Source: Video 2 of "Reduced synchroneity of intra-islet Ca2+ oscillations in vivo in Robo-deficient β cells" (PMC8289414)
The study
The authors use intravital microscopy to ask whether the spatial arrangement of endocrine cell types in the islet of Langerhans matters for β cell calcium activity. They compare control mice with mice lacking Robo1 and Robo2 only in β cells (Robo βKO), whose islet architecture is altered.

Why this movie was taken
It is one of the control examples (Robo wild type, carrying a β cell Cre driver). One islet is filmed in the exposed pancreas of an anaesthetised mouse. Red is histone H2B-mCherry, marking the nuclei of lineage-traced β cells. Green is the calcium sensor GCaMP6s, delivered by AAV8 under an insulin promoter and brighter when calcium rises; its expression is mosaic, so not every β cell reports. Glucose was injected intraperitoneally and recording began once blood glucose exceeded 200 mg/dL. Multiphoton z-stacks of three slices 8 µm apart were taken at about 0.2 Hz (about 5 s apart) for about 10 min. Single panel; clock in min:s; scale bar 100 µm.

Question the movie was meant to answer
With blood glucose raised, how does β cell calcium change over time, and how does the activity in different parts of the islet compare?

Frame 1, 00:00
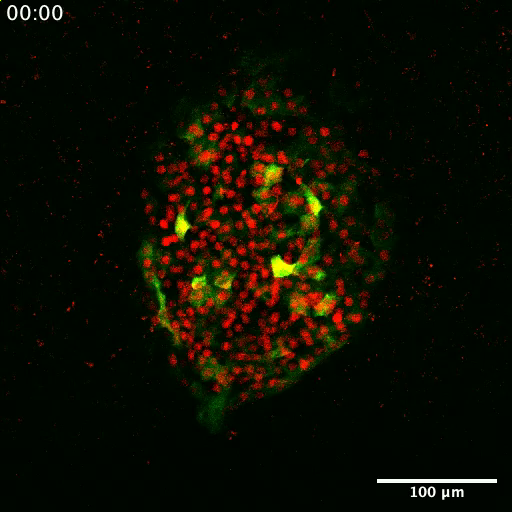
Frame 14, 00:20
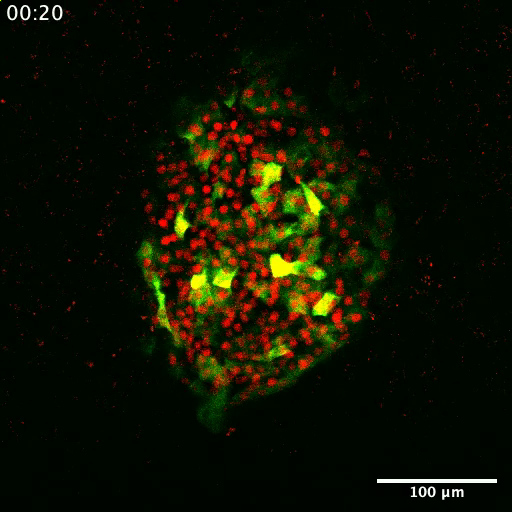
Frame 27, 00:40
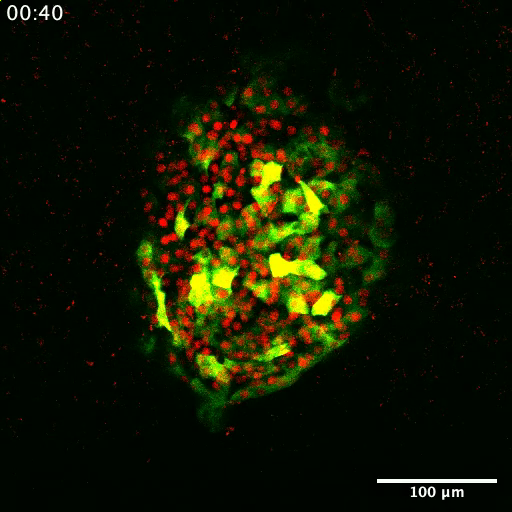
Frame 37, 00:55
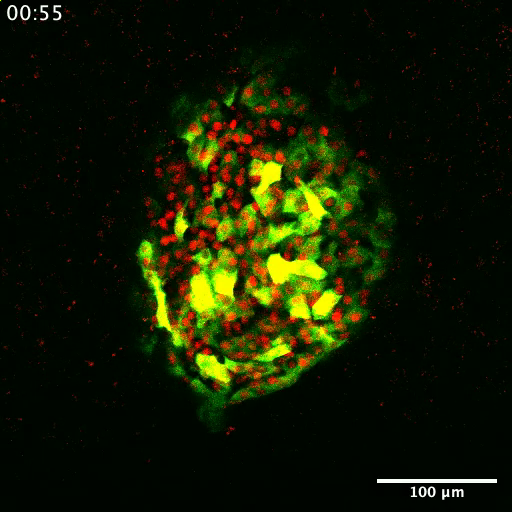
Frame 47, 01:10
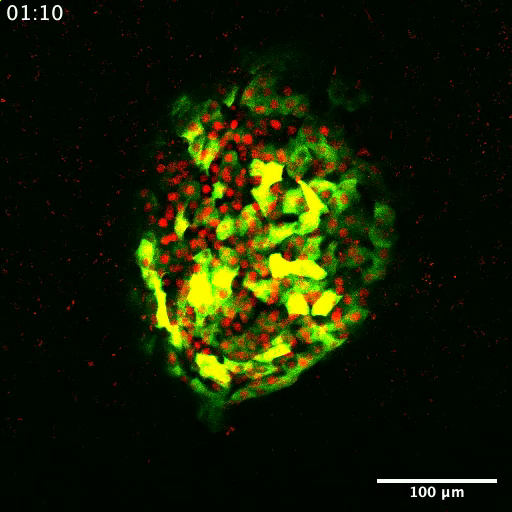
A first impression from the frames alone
The leading region appears to move between cycles. The notes say the second rise repeats the regional order of the first, but the contact sheets suggest only part of the order repeats. At 00:20-00:30 the upper-core cells are already very bright and the far flank is visible, while the marginal cell is thin and the lower-core pair is still separate. At 08:10-08:15 the marginal cell, lower-core patch and lower pole are strong, while the upper core and far flank are weak. By 09:20-09:35 the upper core is again as full as in the first pulse, so timing fits better than lost sensor. Inference: the early-activating site is not fixed, and the phase gradient can rotate between cycles while the nucleus-rich zone stays late. That would argue against one permanent pacemaker region. Caveats: nuclei shift at 08:10-08:15, and the first onset may have begun before recording.

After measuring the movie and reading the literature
Calcium wave's early side shifts between two cycles
In one islet in a living mouse, the order in which regions lit up with calcium mostly repeated over two slow cycles, but the upper core and right flank lost part of their lead in the second cycle while the lower half gained.

Two limits come first. This is one islet with two rises, the second unfinished, so recurrence cannot be tested. And by the reader's own criterion the claim partly fails: half-rise ranks agree between cycles with rho 0.79, and 164 of 212 regions stay on the same side of the islet median.

What remains is a coherent shift within that order. Activation here is unusually gradual: the central 90% of tiles cross half-rise over 67-84 s, against 4-9 s in Videos 1, 6 and 7, so order is measurable at 5 s sampling. I registered on nuclei and timed 220 nucleus-centred regions against the same threshold in both cycles. In the second rise, 12 of 13 upper-core and 10 of 10 far-flank regions came later relative to the islet by more than 7.2 s, three times the split-half error. All 35 lower-core, lower-pole and marginal regions came earlier, 26 of them by more than 7.2 s. Upper-core regions preceded lower-core ones in 64% of pairs in the first rise and 9% in the second. The fitted front turned by about 39 degrees (28-55), and 14 of the earliest 31 regions were retained, though a plane explains only 31-46% of timing variance. The upper-left zone stayed last.

The leading region therefore did not simply move. The far flank weakened but still led the median (7 of 10), and only 4 of 13 upper-core regions went from ahead to behind. The shift survives removal of saturated pixels, background subtraction and replacement of out-of-focus frames. A depth-matched slice is not available.

My reading is a partial rotation of the wave axis, with early-prone regions competing and a lasting bias keeping one zone late. The cause is untested. The first rise may be the initial glucose response, whose early cells differ from later leaders, and local glucose exposure is unknown. The timing of the previous fall explains little. A persistent pacemaker is not excluded, since shared leaders remain and unlabelled or out-of-plane cells could lead both times.

No turn was found in control Video 1; at matched 10 s sampling the main movie still turns, but Video 1 activates too fast to exclude one. The knockout movies are mostly undetermined.

The source paper gives one lag and speed per islet and compares no cycles. Jin et al. 2025 already report axis rotation in 57% of isolated islets. The addition is one likely instance in the living pancreas.

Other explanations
1. First response versus later oscillation. Cycle 1 may be the initial response to rising glucose; first responders differ from later leaders (PMC9506623). Untestable here: the paper says local glucose exposure is unknown. About 25%.
2. Slow change in perfusion, glucose delivery, or alpha or delta cell input. Not measured in this islet. About 10%.
3. Regional differences in when the previous pulse ended. Fall time correlates weakly with interval (rho 0.20-0.27) and raises R2 for cycle-2 timing only from 0.66 to 0.68-0.69; upper core fell later and lower core earlier, which fits, but far flank fell early and rose late, which does not. About 4%.
4. Focus, drift, saturation or display artefact. Against: checks. The main movie flickers in focus and the separate z-slices are not available, so a depth-matched test could not be run. About 4%.
5. Clipped start. None censored at half-rise; 4 of 10 far-flank and 1 of 13 upper-core regions censored at 20%. Clipping would understate their lead. About 2%.
6. Fully fixed order. Rejected as complete, though it describes most of the islet and the late zone.

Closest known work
Nearest: PMC11820133 (opened; Jin et al., eLife 2025; isolated islets, 3D light-sheet at about 2 Hz): leaders change by rotation of the wave axis, 57% of 25 islets, about 60% of early cells retained, period 6.8 min. Same: regional shift, partial retention, slow period. Differs: ex vivo, full 3D, many islets; their late cells shift too, here the late zone is mostly kept. What is left as new: one likely instance in the native pancreas of a living mouse.
PMC9506623 (opened; isolated islets): first-responder clusters are spatially consistent over repeated glucose steps, though the role often passes to a neighbour; distinct from second-phase leaders.
PMC11996457 (only the abstract available; islets engrafted in the eye): leaders stable for at least seven days in vivo; a contrast, on another time scale and site.
PMC8289414 (source, opened): lag and speed per islet only.
PMC11820101 (Insight on Jin et al., search listing only, not opened).

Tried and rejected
Focus or drift; saturation and background light; threshold choice (20-70%); split-pixel noise test; memory of the previous fall (weak); 10 s sampling as the reason Video 1 shows no turn (main movie thinned to 10 s still turns; the small spread in Video 1 remains a limit). A curve-alignment estimate failed in code and was not pursued. A depth-matched slice and five or more cycles per islet, both asked for by the first reader, cannot be had from this movie.

